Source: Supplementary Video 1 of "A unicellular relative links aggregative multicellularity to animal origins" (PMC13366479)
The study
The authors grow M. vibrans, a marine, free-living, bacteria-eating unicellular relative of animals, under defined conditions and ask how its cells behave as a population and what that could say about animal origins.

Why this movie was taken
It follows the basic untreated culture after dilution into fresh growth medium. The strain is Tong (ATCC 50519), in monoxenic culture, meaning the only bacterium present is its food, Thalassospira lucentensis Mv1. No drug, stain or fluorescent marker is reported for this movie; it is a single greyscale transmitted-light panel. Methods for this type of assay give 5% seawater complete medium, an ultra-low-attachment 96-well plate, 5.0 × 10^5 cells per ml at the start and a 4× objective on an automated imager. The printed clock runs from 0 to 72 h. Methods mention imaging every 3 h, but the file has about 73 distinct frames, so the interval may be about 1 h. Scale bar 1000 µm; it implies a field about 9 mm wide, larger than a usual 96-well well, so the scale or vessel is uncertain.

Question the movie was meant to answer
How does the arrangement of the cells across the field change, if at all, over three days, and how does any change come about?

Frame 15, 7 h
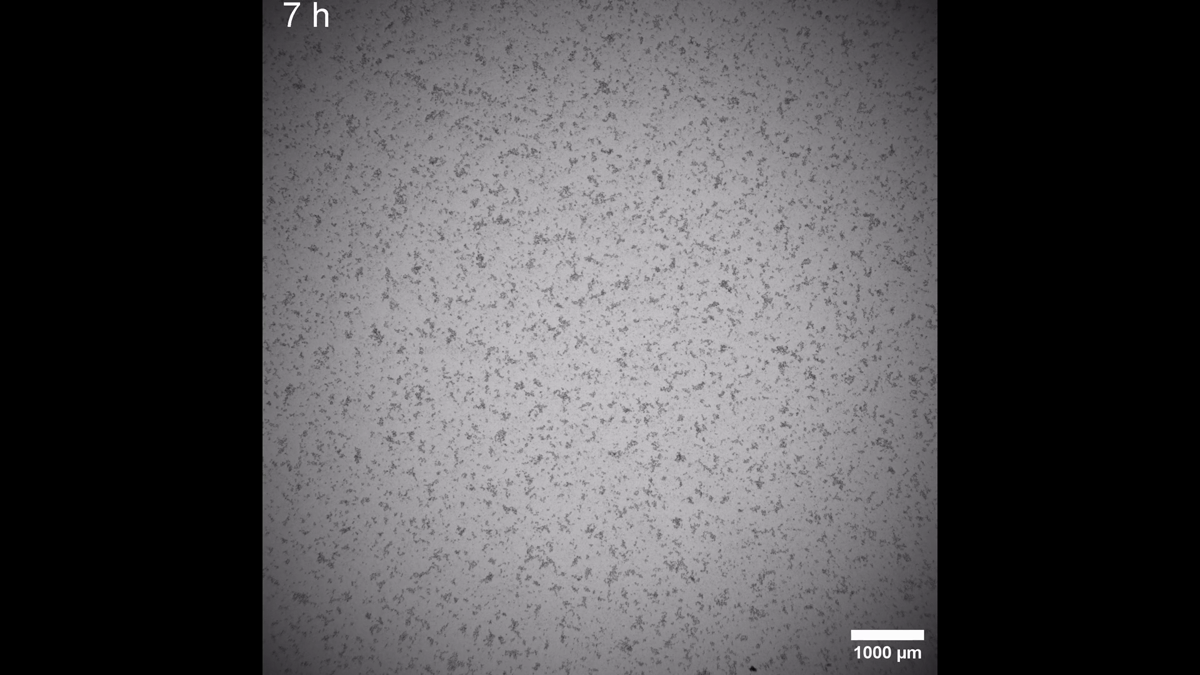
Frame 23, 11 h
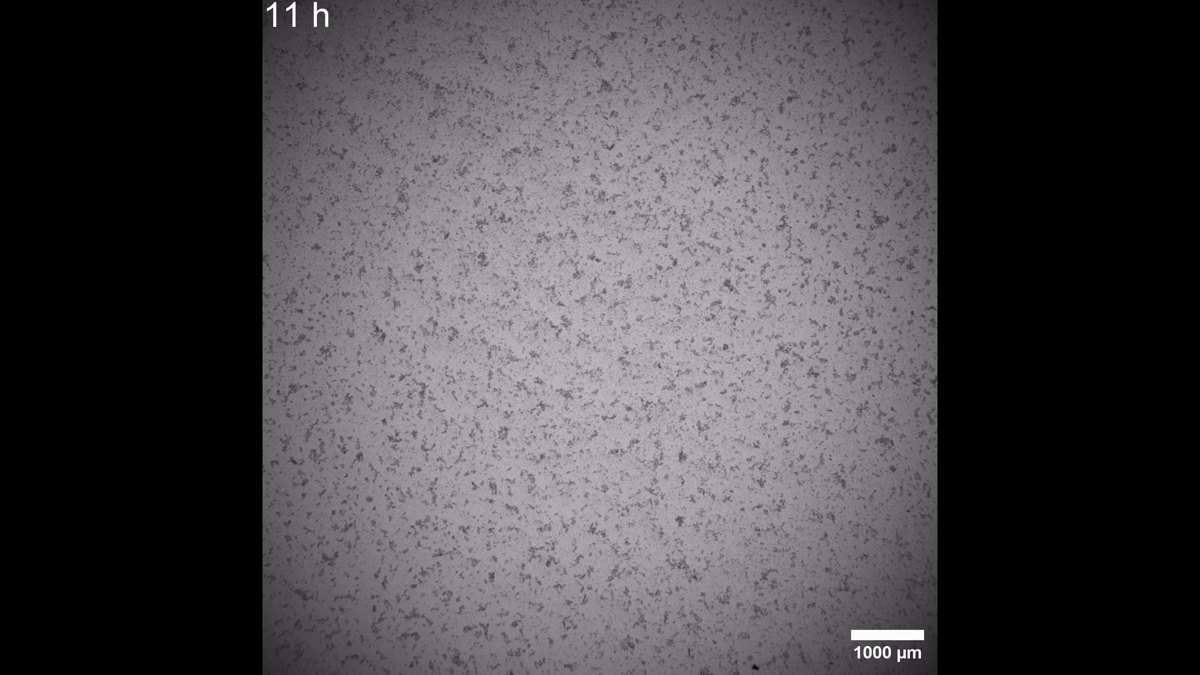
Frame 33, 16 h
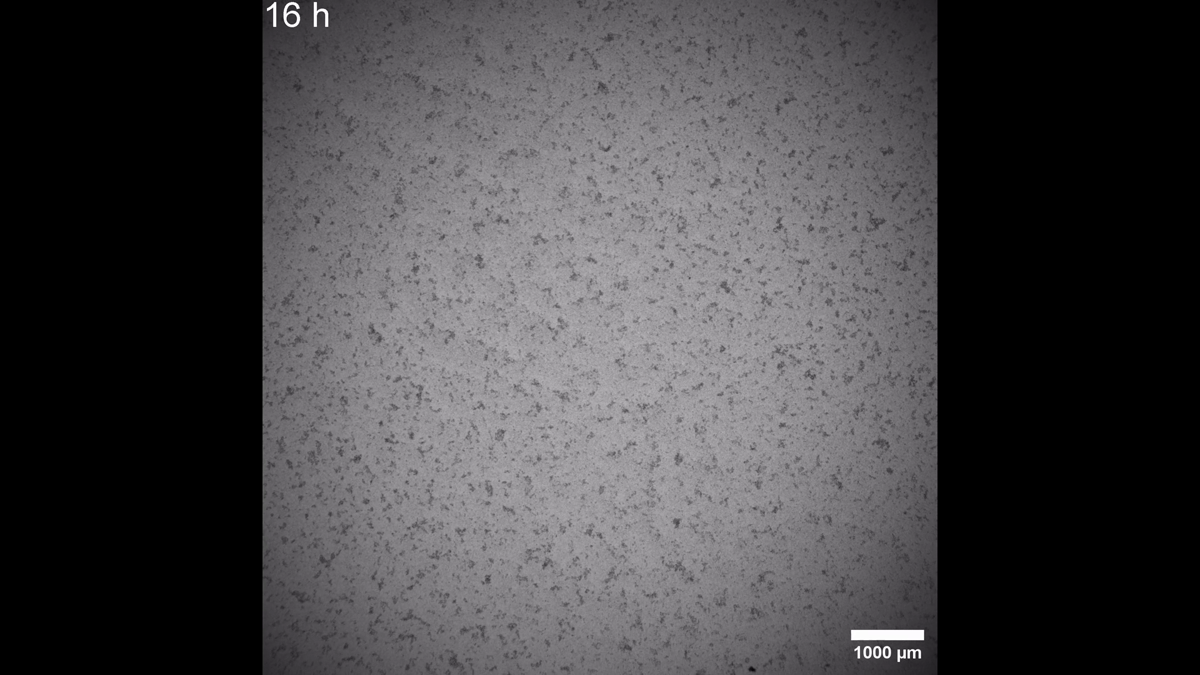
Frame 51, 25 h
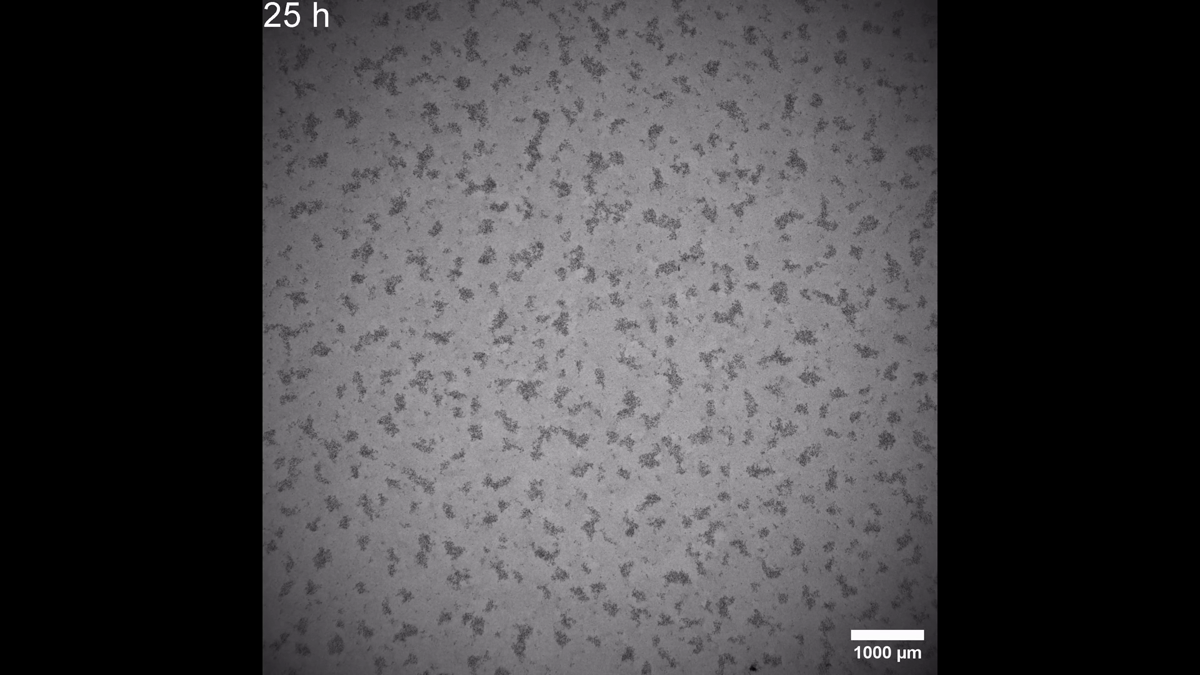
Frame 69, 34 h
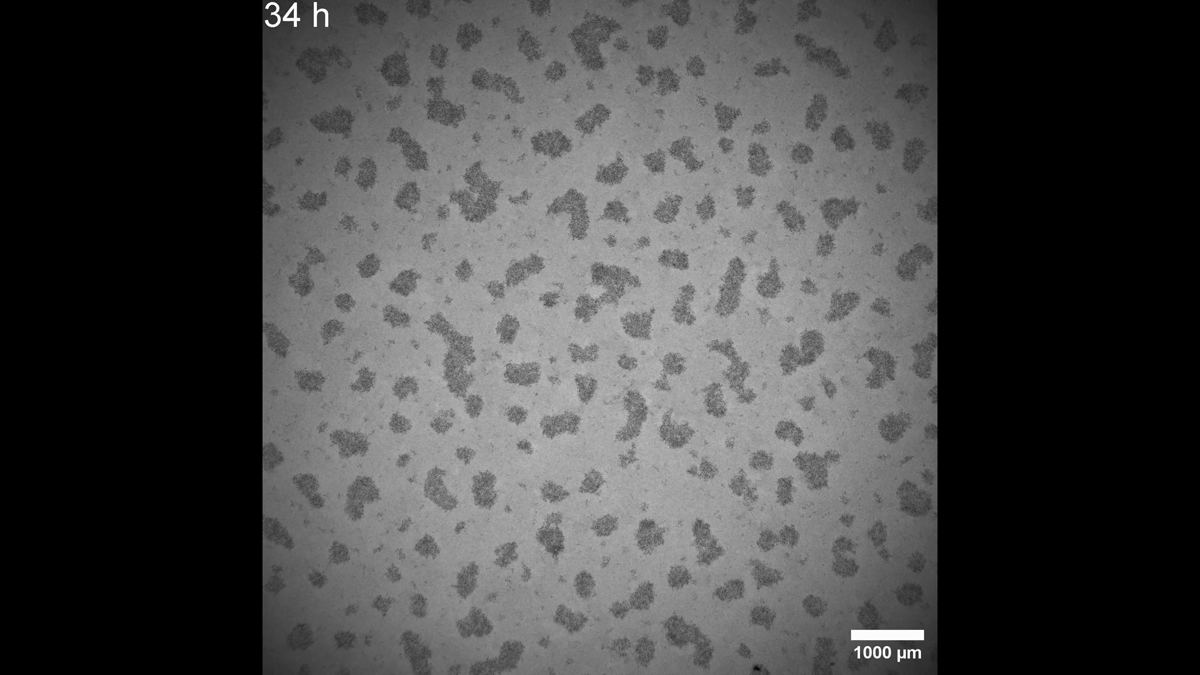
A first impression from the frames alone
A held lawn of cells lets go as a one-sided front and regroups within about two hours. Clumps that kept their places for about twelve hours lose their arrangement between about 19 and 21 h. Frame 42 catches the field half converted: new granules on one side, the old pattern on the other. By 22 h the whole field has regrouped into granular clumps with cleared gaps. The background predicts neither a second round of clustering nor a spatial order to it. Inference: a switch from floor attachment to cell-cell attachment that either spreads between neighbours or follows a gradient of oxygen, temperature, bacteria or cell density. A passing fluid disturbance is the main alternative.

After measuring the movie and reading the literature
Cells hold still, then regroup from one side
A culture of a single-celled relative of animals stays almost frozen in place for about eleven hours, then within about two hours gives up that arrangement and gathers into new clumps, with one side of the field changing first.

Two limits come first. No test here can separate loss of floor attachment from a change in motility or cell-cell adhesion, and the spatial order rests on one image in each of two movies.

The first reader's observation holds. Ministeria cells and small clumps become nearly immobile from about 8 h. Once stage jitter is removed, each hourly image matches the next at 0.91-0.96 until 19 h, and the 9 h arrangement is still recognisable at 19 h (0.77). At 20 h the field is split by a diagonal border: most of the upper part is unchanged, the lower-right is rearranged and more granular. By 21 h the old arrangement is gone everywhere.

This does not look like a moving plate or a current carrying the lawn. Released areas show no common displacement, while the same measurement recovers an imposed shift; some clumps stay put while grains around them rearrange.

The abrupt end of a held pattern occurs in 3 of 3 monoxenic movies sampled every 1-2 h. Monoxenic L27 holds from about 4 to 14 h and at 16 h has two opposite corners released, with the band between still held. Aphidicolin-treated Tong is firmly held on one side only and loses its arrangement everywhere between 19 and 20 h, with no visible order at hourly sampling. Xenic L27 shows no firm hold, only a small dip at 4-6 h. So spatial order stands at 2 of 3.

The interpretation is partly supported. A rapid change to clustering is clear. That letting go of the floor limits it is doubtful: in the aphidicolin movie the loosely held side clusters in the same hour as the held side, although its step was smaller and it had coarsened slowly before. The change coincides with the moment background brightness stops falling, at 20, 19 and 14 h. That may be a bacterial peak, but compaction also brightens the background, xenic L27 turns at about 4 h without such a release, and local cover and dimming do not predict where release begins.

Whether the border travels, or regions change at slightly different times, is undecided. Two starting corners in L27 and near-simultaneous change under aphidicolin favour graded timing. A shared disturbance of the two Tong movies is not fully excluded.

The paper reports onset at about 18 h and merging, using average area. I did not find the hold or the spatial order in the passages read; its main figures could not be opened. Capsaspora and Dictyostelium work shows fast aggregation, detachment and consumption-driven fronts, but not this combination. Deciding test: imaging every 1-5 minutes from 17 to 22 h in many wells, with beads, labelled bacteria and an oxygen sensor.

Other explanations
These overlap, so they do not sum to one. 
1. Release from floor attachment as the limiting step (first reader): about 30%; the needed test, imaging of adhesion at cell scale, cannot be run on these files. For: the held pattern vanishes as clumps form; the paper says cells attach more tightly and aggregate less on tissue-culture plastic. Against: in the aphidicolin movie (1 of 1 where it can be asked) the right side was held only loosely (hourly correlation about 0.5-0.8), yet coarsened in the same hour as the firmly held left (area-weighted clump size 62 to 93 px right, 79 to 131 px left, 19-20 h). Counting against my use of this: the right side had already coarsened slowly (47 to about 66 px, 8-15 h), its contrast rose little (0.0495 to 0.0517), its step was smaller, and it was partly held. 
2. Neighbour-to-neighbour spread, a true travelling wave: about 15%. For: continuous border. Against: single image; L27 starts in two opposite corners; aphidicolin converts everywhere between two hourly images. 
3. A gradient of oxygen, temperature, bacteria or depth setting local onset: about 50%, one form of the best explanation; not measured. The pattern of release differs between main and L27. 
4. Fluid or plate disturbance: about 10%. Against: no coherent displacement, clumps that stay, and a half-converted state at another time in another strain. Not excluded: both Tong movies change at 19-20 h and might share one run. Aphidicolin had a 6 px offset at 17-18 h, before the change; local matching recovered the pattern (0.77). 
5. Break-up of a bacterial film pinning the cells: about 20%. For: faint streaks in the held floor are gone by 22 h (by eye), and the brightness turn. No film seen directly. 
6. Focus or illumination artefact: under 3%; held and released regions are in the same image and clumps differ in position, not just sharpness.

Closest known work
Nearest, opened: PMC13366479 (source). Same movie; onset at about 18 h and merging of clusters. What is left as new: the hold of about 11 h, its loss within about 2 h, and the spatial order at 20 h. 
PMC3870316 (passages opened), Capsaspora: adherent cells detach late and encyst; aggregation is an alternative path. Same theme of adherent and aggregated states; no spatial order in the passages read. 
PMC13171883 (passages opened), Capsaspora: lipids induce aggregation within seconds by filopodial retraction. Same fast switch in a filasterean; triggered by addition. 
PMC10959527 (passages opened): contraction with loss of substrate foci in Capsaspora Hippo mutants; cell scale, not a population event. 
PMC8378850 (passages opened), Dictyostelium: self-made oxygen gradient drives a moving ring; a consumption-set front, but by migration under a cover. 
PMC6408547, PMC6478855 (not opened, search results only): cAMP waves in Dictyostelium aggregation.

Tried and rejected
Whole-field drift or plate shift (local matching with a positive control). Duplicate or spliced frames (pairs only). Local cell cover at 8 or 19 h, contrast, background and prior dimming as predictors of where release starts: all |rho| below 0.2, a result against a simple density or turbidity trigger. Dimming stalling on the right at 18-19 h did not match the released zone. Front speed not computed. Literature searches found no earlier report, but cover titles and abstracts of open papers only.

